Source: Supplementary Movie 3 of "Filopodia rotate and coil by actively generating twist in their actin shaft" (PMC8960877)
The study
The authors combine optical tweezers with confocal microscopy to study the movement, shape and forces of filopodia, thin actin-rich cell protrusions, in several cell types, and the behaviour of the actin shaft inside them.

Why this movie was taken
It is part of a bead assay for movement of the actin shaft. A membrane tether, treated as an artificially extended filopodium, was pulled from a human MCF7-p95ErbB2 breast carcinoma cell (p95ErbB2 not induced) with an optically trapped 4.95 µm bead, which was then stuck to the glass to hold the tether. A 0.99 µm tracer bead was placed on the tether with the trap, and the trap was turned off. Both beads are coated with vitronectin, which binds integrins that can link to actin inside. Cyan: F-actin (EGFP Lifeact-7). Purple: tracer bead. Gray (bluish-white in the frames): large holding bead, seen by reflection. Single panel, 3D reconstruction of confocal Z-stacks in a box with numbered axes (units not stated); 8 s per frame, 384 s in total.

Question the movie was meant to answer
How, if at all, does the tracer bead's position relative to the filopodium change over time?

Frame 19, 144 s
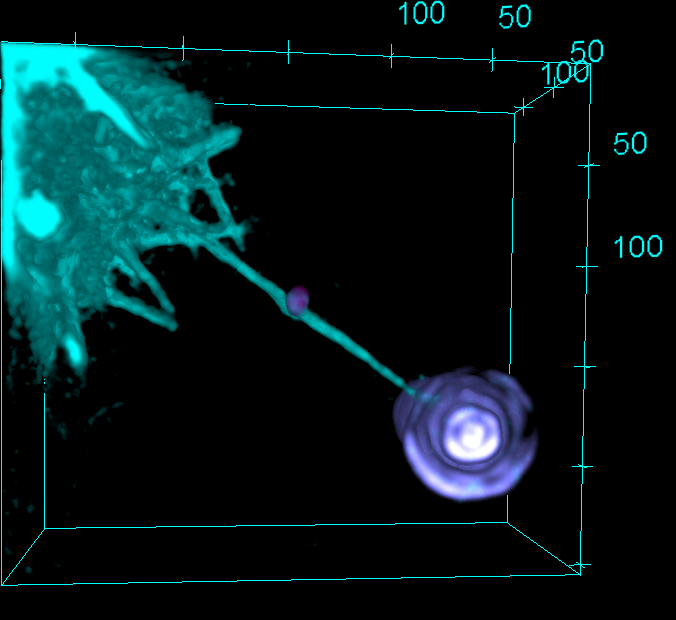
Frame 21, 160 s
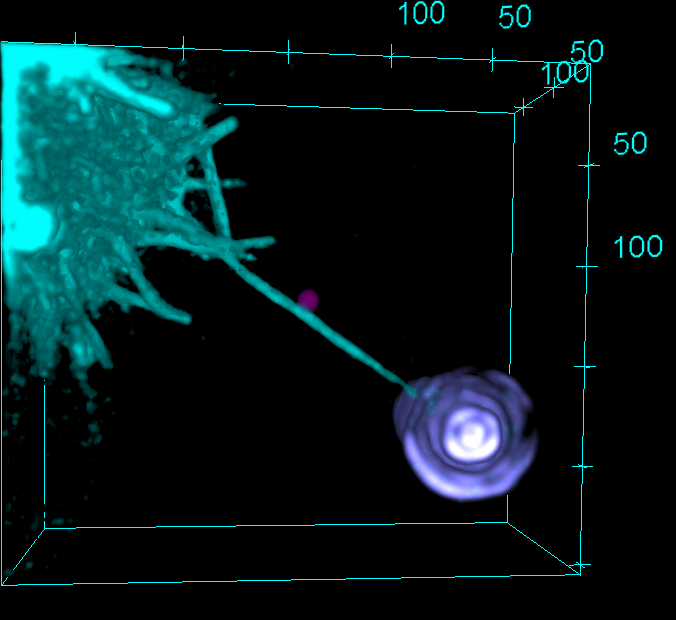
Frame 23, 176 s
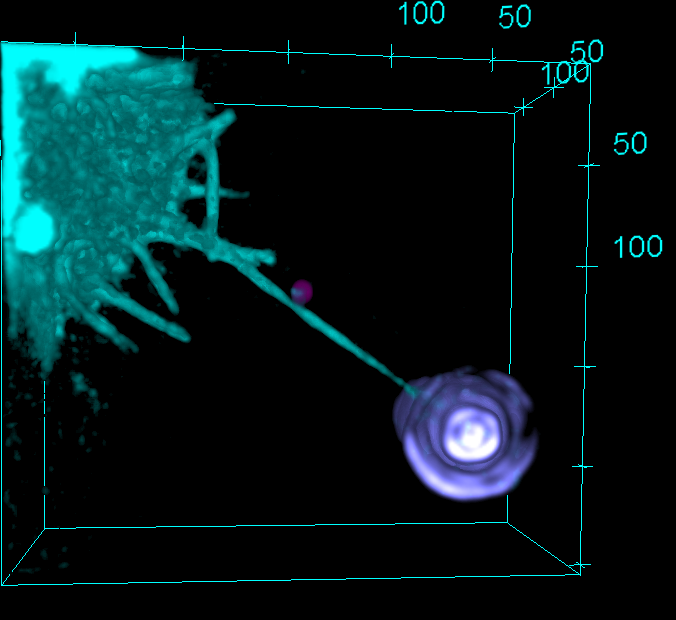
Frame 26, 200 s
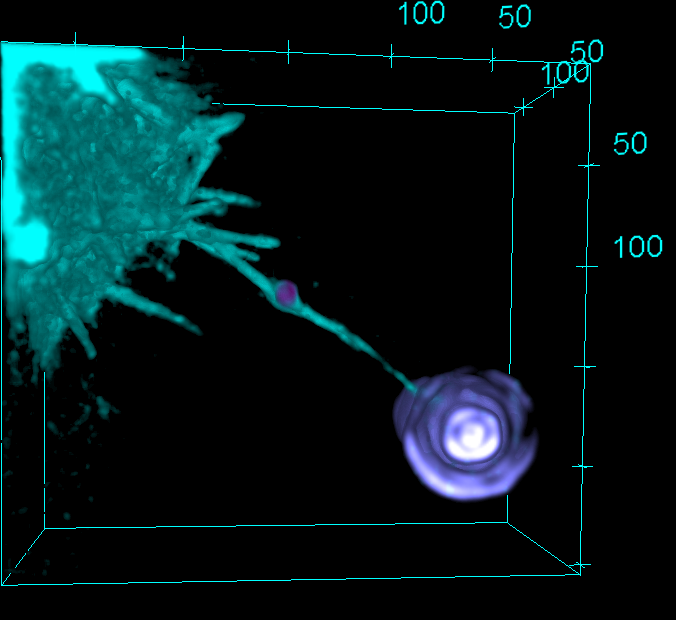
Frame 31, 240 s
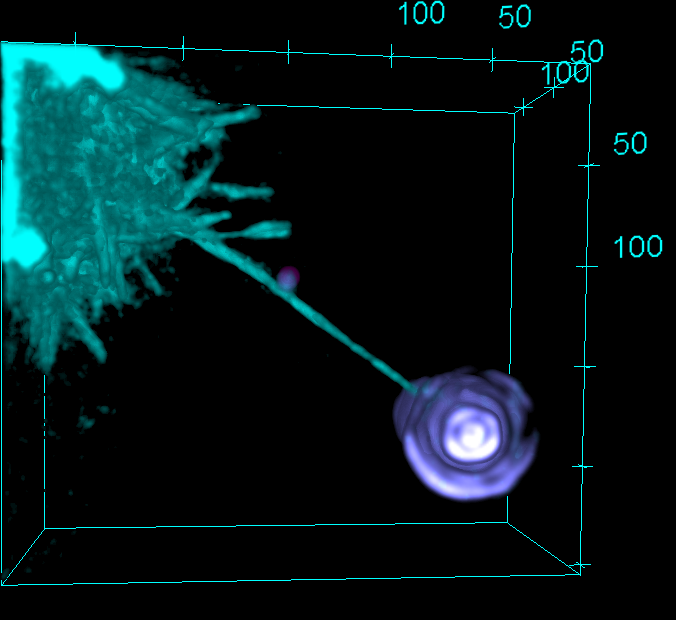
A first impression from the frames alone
The bead keeps turning and drifting cellward while the F-actin core is broken on its tip side. Seen: the Lifeact shaft near the holding bead narrows, is interrupted at 192 s, and is bridged by a thin strand at 200 s. The bead meanwhile goes from the lower flank to the front to the upper flank (192-208 s) in the same order as before. Inference: neither torque nor axial pull needs a continuous actin link to the fixed end, which places the drive on the cell side of the break, at the filopodium base or cortex. It works as an accidental severing experiment. Limits: a few filaments below detection could still bridge the gap, and membrane continuity is assumed because the bead stays on its path.

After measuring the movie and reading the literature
Bead keeps circling while actin beyond it thins
In one pulled cell tube, a small bead kept circling and creeping towards the cell while the actin core beyond it thinned almost to nothing for about 24 seconds and then refilled, but the clip cannot show whether the core was fully broken or where the turning is driven.

No movie here tests whether the core was mechanically cut, and this is one event in one tether (1 of 1). With that limit, the first reader's observation holds.

Actin signal in the last stretch before the holding bead falls from about 1,300-1,600 units to 331 at 192 s and is back near 1,000 by 240 s, as a thinner core. Only at 184, 192 and 200 s does any point fall below a peak of 50, and rendered signal vanishes over only about 6 px (roughly 0.2 um, scale inferred) in the single frame at 192 s. Faint actin beads remain beyond it. The cell's Lifeact signal is steady and the weak spot travels cellward for over a minute, against bleaching, focus loss or a splice. Movie 4 shows the gap too but is the same recording.

The bead passes behind, below, in front and above the core through the gap, as elsewhere, and keeps drifting cellward. The order could be read at 8 of 9 upward and 5 of 8 downward passages; one step just before the gap, 168-176 s, is too fast for the 8 s sampling. The three shortest of eight turns bracket the thinning, but they shorten beforehand and the relation to core signal is not significant (p = 0.17).

The likeliest cause, inferred, is that the original core lost filaments near the holding bead, its weak part was carried cellward and new actin refilled behind. Against a simple rigid rod, the weak spot moves faster than the bead (0.45 against 0.27 px/s). The nearest paper opened, PMC13578904, describes actin discontinuity, retraction and regrowth in axonal nanotubes. Movie 10 shows a similar loss and recovery in one tether, in a single plane.

What survives is narrow: a full-thickness core reaching the fixed end was not needed for this bead to turn. A complete break is unproven, since a few filaments could bridge it. Placing the drive at the base or cortex goes too far: motors along the intact cell-side core, as the source paper models (Fig. 7), predict the same. The paper also reports rotating free tips, so rotation without a fixed end is not new. It plots this trajectory through the gap (Fig. 2); neither that figure nor the supplementary bead figures mark the thinning. What is new is only the coincidence, unreplicated. Cutting the core on either side of a tracer bead would decide.

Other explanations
1) A few filaments below display threshold keep the link. For: strands at 184 and 200 s, faint beads at 192 s. Against: nothing decisive. About 65-70%; compatible with the best account but removes the severing claim.
2) Drive distributed along the core (myosin V/X drag; the paper's model, Fig. 7a). For: slower tip rotation after myosin Va, Vb or X silencing; the cell-side core is intact. Against: nothing in this clip. About 60%.
3) Torque made at the tip, for example by formins at the holding bead. Against: tip side thinned; no mDia1 effect in the paper. Not excluded if filaments bridge. About 7%.
4) Focus, z-clipping, bleaching or splice. Against: dim spot travels for over 60 s, cell signal steady. About 5%.
5) Bead on membrane only. For: Movie 4's caption says not linked to actin. Against: main text says linked; regular turns and cellward drift. About 8%.
6) The tip link brakes rotation. For: the three shortest turns start at 141-200 s. Against: turns shorten before the gap, the first turns lengthen and shorten with no change in core, Spearman rho 0.40, permutation p = 0.17, 8 turns. About 15%.

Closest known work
PMC13578904 (opened in passages; nearest): axon nanotubes with cyclic actin growth and retraction, discontinuity coinciding with force drop, refill, helical buckling. Same: tip-side break and regrowth in a pulled tube. Differs: axons, no tracer bead rotation in the passages read; finds no effect of blocking myosin V on the force cycles.
PMC8960877 (source, opened): same bead and rotation, and rotating free tips; thinning not described where I looked.
PMC5736583 and PMC6689027 (search abstracts only): filopodia right-screw rotation during retraction; bead pulling with myosin IIA at bases.
Two recalled leads did not open under the ids tried and are untested.
Left as new: only the coincidence, in one tether, of ongoing bead rotation with near-interruption of the tip-side core.

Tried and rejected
Splice, bleaching or focus loss. Movie 4 as a repeat: same recording. Shaft-texture cross-correlation: r below 0.3 and inconsistent between lags, gave no flow speed. Turn period against distal core signal: p = 0.17. Front/behind test: agrees where overlap was imaged, but unresolved at 1 of 9 upward and 3 of 8 downward passages. Colour-threshold tracking in Movie 3 lost the bead in some frames.

